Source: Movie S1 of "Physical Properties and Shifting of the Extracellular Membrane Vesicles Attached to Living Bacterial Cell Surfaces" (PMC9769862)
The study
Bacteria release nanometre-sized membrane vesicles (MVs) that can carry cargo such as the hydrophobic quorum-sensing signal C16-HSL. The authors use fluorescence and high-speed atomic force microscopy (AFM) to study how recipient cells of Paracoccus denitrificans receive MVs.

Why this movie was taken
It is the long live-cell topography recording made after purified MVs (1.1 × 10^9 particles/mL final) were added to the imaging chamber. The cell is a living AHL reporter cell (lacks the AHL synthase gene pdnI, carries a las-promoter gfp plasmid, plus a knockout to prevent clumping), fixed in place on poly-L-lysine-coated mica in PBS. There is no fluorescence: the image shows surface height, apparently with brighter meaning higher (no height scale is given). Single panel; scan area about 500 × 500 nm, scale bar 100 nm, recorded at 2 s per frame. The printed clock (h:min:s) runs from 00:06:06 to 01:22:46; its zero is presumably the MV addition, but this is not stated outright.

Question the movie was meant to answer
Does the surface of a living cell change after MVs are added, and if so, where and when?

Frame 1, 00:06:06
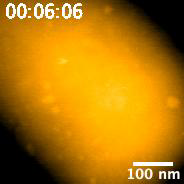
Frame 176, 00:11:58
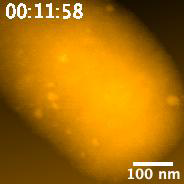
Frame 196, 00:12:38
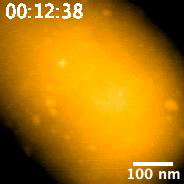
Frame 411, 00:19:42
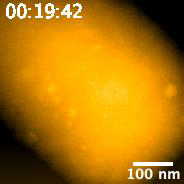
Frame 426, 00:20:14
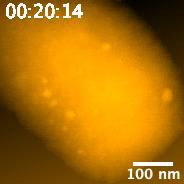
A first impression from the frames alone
Long lag, then lasting and widespread roughening. Frames: for about 26 minutes bumps mostly swap places with little net gain. The crown fills from about 33 min, and fine bumps spread over the flanks mainly after about 48 min. Simple adsorption from a fixed stock should be steady or fastest early. Inference: the surface may become stickier as held vesicles capture more, the living cell may respond late (envelope stress, blebbing in PBS), or the bath may change, for example by evaporation. A delayed cell response to vesicle cargo is possible but untested here.

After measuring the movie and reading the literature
Late vesicle build-up, already plotted by the authors
On one bacterium, the surface stays almost unchanged for about half an hour after vesicles are added and then fills with bumps; the paper already plots this curve, and slow delivery of vesicles to the spot is a simpler, though untested, explanation than a delayed response by the cell.

What could not be tested comes first: there is one time course from one cell, no measure of the vesicle concentration at the scanned spot, and no pre-mixed or fixed-cell run. The cause of the lag is therefore open.

The lag itself is real. The surface of this Paracoccus cell hardly changes for about half an hour after vesicles are added, then fills with bumps until the film ends. Clear bumps number 5-8 until 38 minutes and 45 at 81 minutes. The break-point is 40 minutes (38.5-41.5), or 32 if faint bumps count; the flanks follow the crown. Bumps inserted during the lag are nearly all found, and a bump present throughout keeps its contrast. Another broadens, and scan noise doubles, so some late fine grain is instrumental.

It is not new. Figure 3F plots the count from this movie, flat to about 35 minutes and then rising to 94. My count matches its shape (r = 0.98) but not its late plateau. The text says only that numbers rose after 20 minutes.

Why the delay? More lasting arrivals are needed: only 5 clear gains occur before 40 minutes, yet bumps in the common field climb from 10 to 36 between 41 and 78 minutes, more than better holding could supply. Holding did improve as well, since 5 of 11 clear losses fall before 24 minutes. And the film cannot tell more vesicles from stickier contacts. A model of bound vesicles recruiting others fits slightly worse than a step or ramp, on 22 events.

I favour delivery because of the set-up. Nine microlitres went into a 54 microlitre chamber after buffer was drawn from its edge, with no mixing described. Such small particles need tens of minutes to diffuse a few tenths of a millimetre. In the paper's other set-ups, binding is under way within a minute by fluorescence and bumps are present by 30 minutes. A uniform bath loads fastest at first, as shown for silver particles on mica.

A cell-made origin is less likely: three cells given the signal alone show no spheres, and one vesicle-free cell stays smooth for 60 minutes. But one of three vesicle-free PBS cells looks finely grainy, so fine grain alone is not proof of vesicles, and a slow response to vesicle cargo was never tested.

Two leftovers: the final density exceeds what planar diffusion at the stated dose supplies, perhaps because small vesicles are undercounted; and 8 of 32 late bumps took over three minutes to rise. Pre-mixing the bath, or watching fluorescent vesicles reach the spot, would settle the main question.

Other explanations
1. Surface becomes stickier, or held vesicles capture more (about 18%). FOR: strict loss falls after 24 min (5 of 11 losses come in the first 18 min); gains sit slightly nearer old bumps (mean rank 0.40, chance 0.50, n = 22, inconclusive); higher sticking would look like higher arrival. AGAINST: gain proportional to bump number has log-likelihood -20.6, against step -17.3, ramp -18.4, constant -22.9 (22 gains, fitted break-point in the step, so weak). The paper calls binding homogeneous.
2. Delayed cell response or blebbing (about 8%). FOR: some late bumps rise over minutes. AGAINST: 3 of 3 cells in 0.2 uM C16-HSL for 30 min lack spheres; size overlap with purified MVs, though narrower (Fig. 3G). A slow response to MV cargo beyond 30 min is untested.
3. PBS, scanning or tip change as main cause (about 4%). AGAINST: 1 of 1 MV-free cell scanned 60 min shows no bumps (Fig. S4A), shorter than this film. FOR: 1 of 3 unscanned-control cells in PBS at 30 min looks finely grainy without MVs (Fig. S3Cii middle), so fine flank grain need not be vesicles.
4. Evaporation (about 3%). Only modest concentration is plausible (inference).
5. Late local source such as lysing neighbours (about 7%). P. denitrificans makes MVs by lysis under DNA damage (PMC8958291, abstract only). Planar diffusion at the stated dose gives about 0.1 per 0.25 um2 in 80 min, isolated cells 43-83, observed about 94. Undercounting of sub-50 nm vesicles by particle tracking (PMC6203808, abstract only) is a simpler reason.

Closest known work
- PMC9769862 (opened: text, figures, supplement) is the nearest: same movie, same curve in Fig. 3F. What is left as new is only the breakdown into gains, losses and rise times, on one cell.
- PMC3601260 (passages opened): 28 nm silver particles on polymer-coated mica from a uniform suspension follow 2(D/pi)^1/2 t^1/2 n, linear in root time. Same transport physics; hard particles, no cell, no edge injection. It supports the premise that a uniform bath loads fastest early.
- PMC10037094 (passages opened): minireview from the same groups on MV signalling and AFM; no binding lag in the passages returned.
- PMC5724897 (listing only): real-time entry of bacterial vesicles into host cells; different recipient.
- PMC8958291 (listing only): P. denitrificans MVs form by lysis under DNA damage.
- PMC6203808 (listing only): particle tracking insensitive below 50 nm.

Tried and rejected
- Display rescaling, drift and missed early detection: rejected.
- Better holding as the sole cause: rejected by net rise against early gains; as a contributor: not rejected, since strict loss falls after 24 min.
- Self-accelerating capture: not favoured, not excluded (22 gains).
- First rise-time measure read a 5 min ramp as 84 s; replaced by a fit checked on inserted bumps.
- Strict gains total only 22 while the common field gains 26 bumps, so gradual or adjacent arrivals are missed.
- Track births and deaths are inflated by fragmentation.
- Fig. 3F values and Fig. 3H counts were read by eye.

